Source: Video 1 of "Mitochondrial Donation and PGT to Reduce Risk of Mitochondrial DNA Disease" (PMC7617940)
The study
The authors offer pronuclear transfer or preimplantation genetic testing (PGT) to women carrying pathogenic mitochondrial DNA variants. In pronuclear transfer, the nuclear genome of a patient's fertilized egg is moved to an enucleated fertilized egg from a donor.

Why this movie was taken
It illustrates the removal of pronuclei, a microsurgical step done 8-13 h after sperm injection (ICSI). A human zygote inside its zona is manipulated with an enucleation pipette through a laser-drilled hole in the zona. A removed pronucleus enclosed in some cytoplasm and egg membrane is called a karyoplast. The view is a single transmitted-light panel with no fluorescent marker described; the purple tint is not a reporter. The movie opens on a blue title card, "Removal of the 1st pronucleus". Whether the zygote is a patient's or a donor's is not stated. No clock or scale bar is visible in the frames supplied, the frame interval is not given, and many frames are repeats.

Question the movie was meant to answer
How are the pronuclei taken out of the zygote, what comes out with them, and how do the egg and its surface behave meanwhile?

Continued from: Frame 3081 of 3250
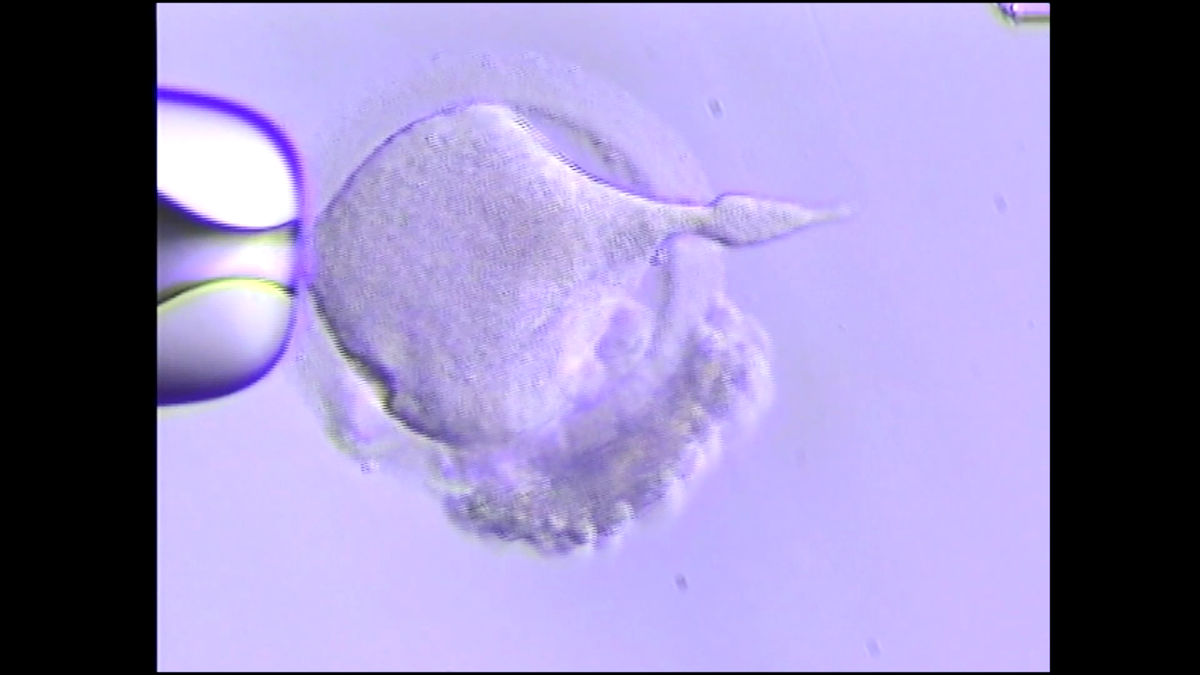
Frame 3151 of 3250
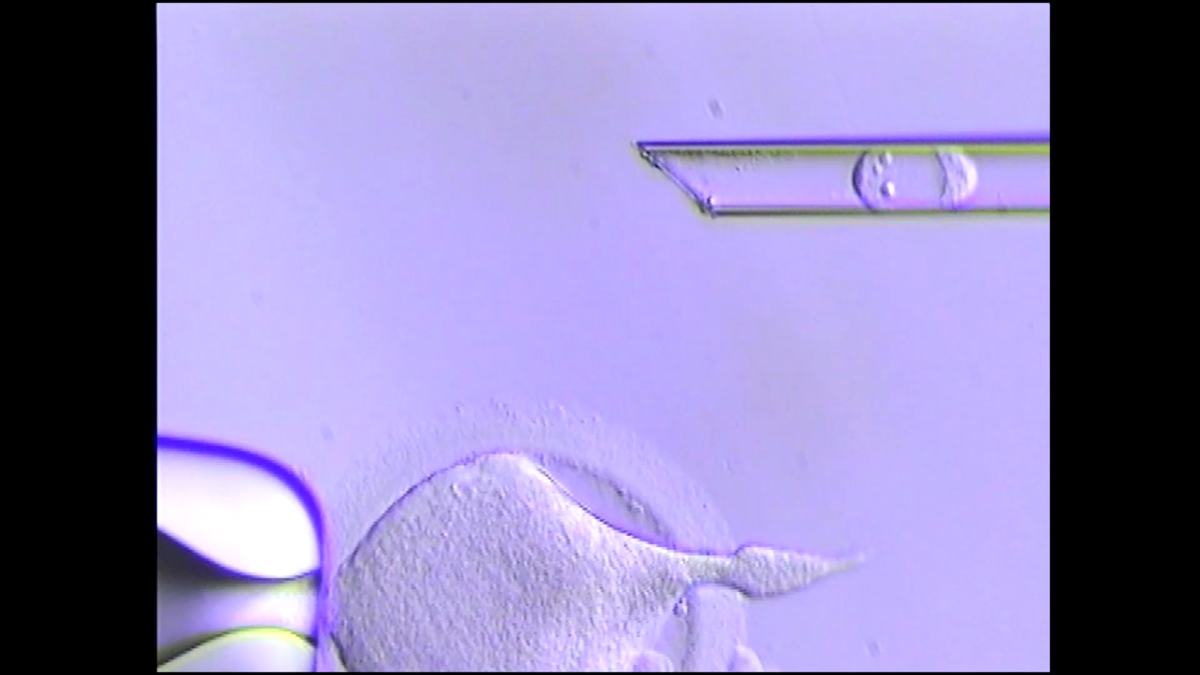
The zygote's second pronucleus is now clearly packaged as a separate karyoplast. As the field shifts to bring the pipette into view, clear medium separates the karyoplast's rounded rear edge from the tip, and no thread leads back to the egg. Nothing spills from either side, so both membranes have probably resealed.

The pronucleus makes up most of this short plug. Three or so nucleolar precursor bodies sit near the trailing end, smooth nucleoplasm fills the middle, and a curved nuclear edge meets a granular ooplasm cap in front. That layout fits an intact envelope, with the bodies having dropped back as seen earlier. Little granular ooplasm remains behind them, so my worry about a long trailing column was overstated: most of it stayed with the egg. The karyoplast still carries some ooplasm, surely with mitochondria, but very little compared with the egg.

The enucleated egg keeps its cone, swelling and strand, again showing weak recoil. The first karyoplast is not visible in this part of the pipette.

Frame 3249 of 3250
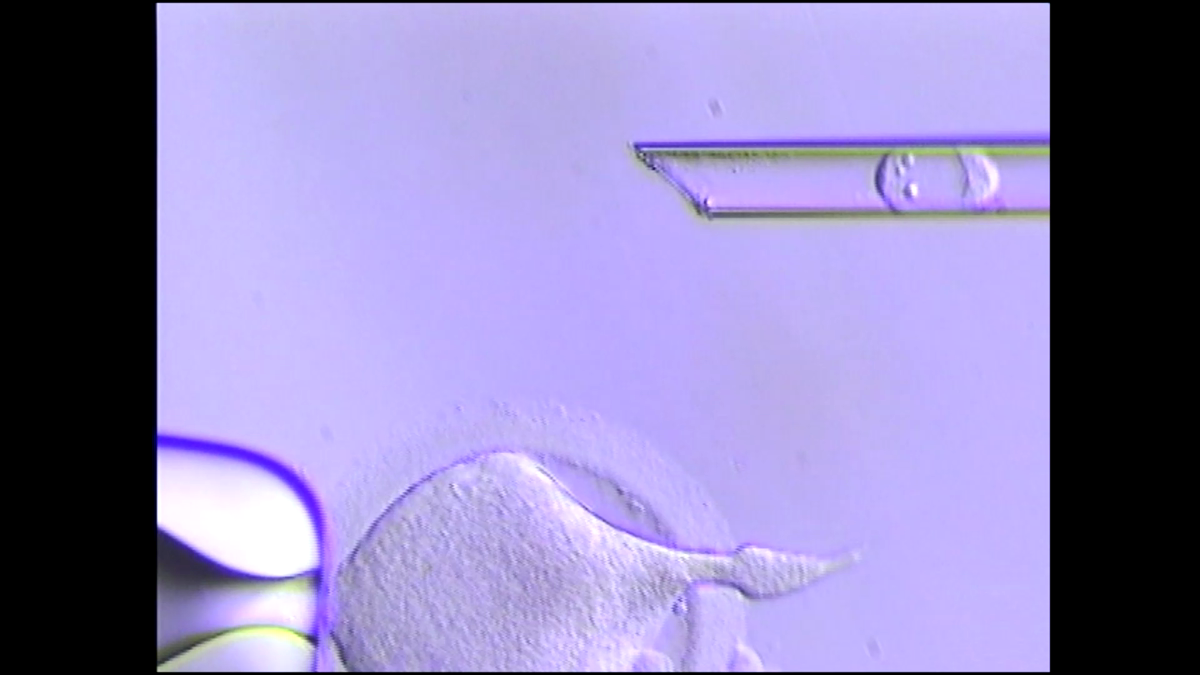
The second karyoplast now behaves as a closed, free package. It creeps steadily deeper into the pipette while the tip stays almost still, probably under slight residual suction. Its nucleolar precursor bodies, smooth nucleoplasm and crescent of ooplasm keep their order and spacing, and its overall length barely changes. Nothing trails behind it, which supports a sealed membrane and an intact nuclear envelope, though neither has been tested directly.

The enucleated egg does not respond. Its cone, swelling and tapered strand persist without leaking, again consistent with resealing and weak cortical recoil.

By the movie's end, then, each pronucleus has left by being drawn out in stretched membrane and ooplasm, with no visible puncture of the egg. Most ooplasm, and so presumably most mtDNA, stays behind, but each karyoplast carries some. Mitochondrial carryover, the fate of the first karyoplast, and the viability of both karyoplasts and egg remain unmeasured here.

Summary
The zygote holds its two parental genomes in separate pronuclei within a shared, mitochondria-bearing ooplasm, so each can be removed while still packaged. Times are frame numbers, because no clock is visible. The surface indents around the pipette without visibly tearing (about 498). Ooplasm and membrane then enter the bore, followed by the first pronucleus, probably nuclear edge first and nucleolar precursor bodies last (about 660-778). The trailing ooplasm narrows to a neck inside the pipette and parts between about 913 and 925, leaving a rounded karyoplast there and a finger of ooplasm on the egg. The finger draws back partly, while the second pronucleus stays rounded in place (1023-1121). After a cut of unknown length, the pipette indents the egg more deeply (1527). The second pronucleus squeezes in as a lobed but apparently intact body (1933-2108). Withdrawal stretches an ooplasmic bridge through the zona opening (2521-2682), which thins to a strand beyond a swelling (2983). The egg appears separate by 3032, and the karyoplast is seen to be separate by 3151. By 3249 it moves up the bore as a compact plug, while the egg keeps its drawn-out shape without leaking.

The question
The movie answers this partly. The route is clear: pronuclei leave one at a time, drawn through the zona opening inside stretched egg membrane (764-925 and 1933-3151). Some ooplasm leaves too. Most of what trailed the first pronucleus stays with the egg, whereas a cap leads the second (3151-3249). From outlines, taken as rotationally symmetric, the second karyoplast is about 2% of the egg's volume and its ooplasm cap well under 1%. Mitochondria are surely included but are unresolved, so mtDNA carryover is unmeasured; earlier human work reported under 2% on average after optimization [PMC4359624]. The egg surface folds, cones, necks and thins without visible leakage (498, 925, 2010, 2682, 2983). Resealing is likely, since both karyoplasts and the egg show smooth rounded or tapered ends, but it is untested. The last break of each bridge is not seen. The first karyoplast is seen only briefly, with its front out of view. Drug use, parental origin and viability cannot be judged.

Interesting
1. The second pronucleus kept its nucleolar precursor bodies on the side facing its lost partner (1023, 1121). Polarity may be held by chromatin or remaining microtubules, or the bodies may simply have lacked time to drift. I am confident of the position but not the cause. Timed imaging of labelled chromatin and microtubules, with and without depolymerization, would test this.

2. The second pronucleus straddled the pipette mouth, then regained a curved edge as its bodies dropped back (1933-2521, 3249); the first probably entered the same way (about 660-720). This suggests a flexible envelope and mobile bodies, though rotation could mimic the latter. I am fairly confident the second did not rupture grossly. A nuclear-import reporter and lamin and DNA-damage staining would reveal subtle harm.

3. Drawn-out ooplasm recoiled unequally. The first finger shortened by nearly a third soon after release and further across the cut (925-1121), while the second swelling and strand held their shape (3032-3249). Weak cortical tension, short viewing time or zona confinement could explain this; my confidence is moderate. In the paper's second movie, another enucleated egg carries a round ball of ooplasm outside its zona on a narrow neck, which suggests that ooplasm can round up outside while the opening holds the neck. Micropipette tension measurements, drug washout and zona removal would separate these, and mtDNA assays could relate pinch position to carryover.

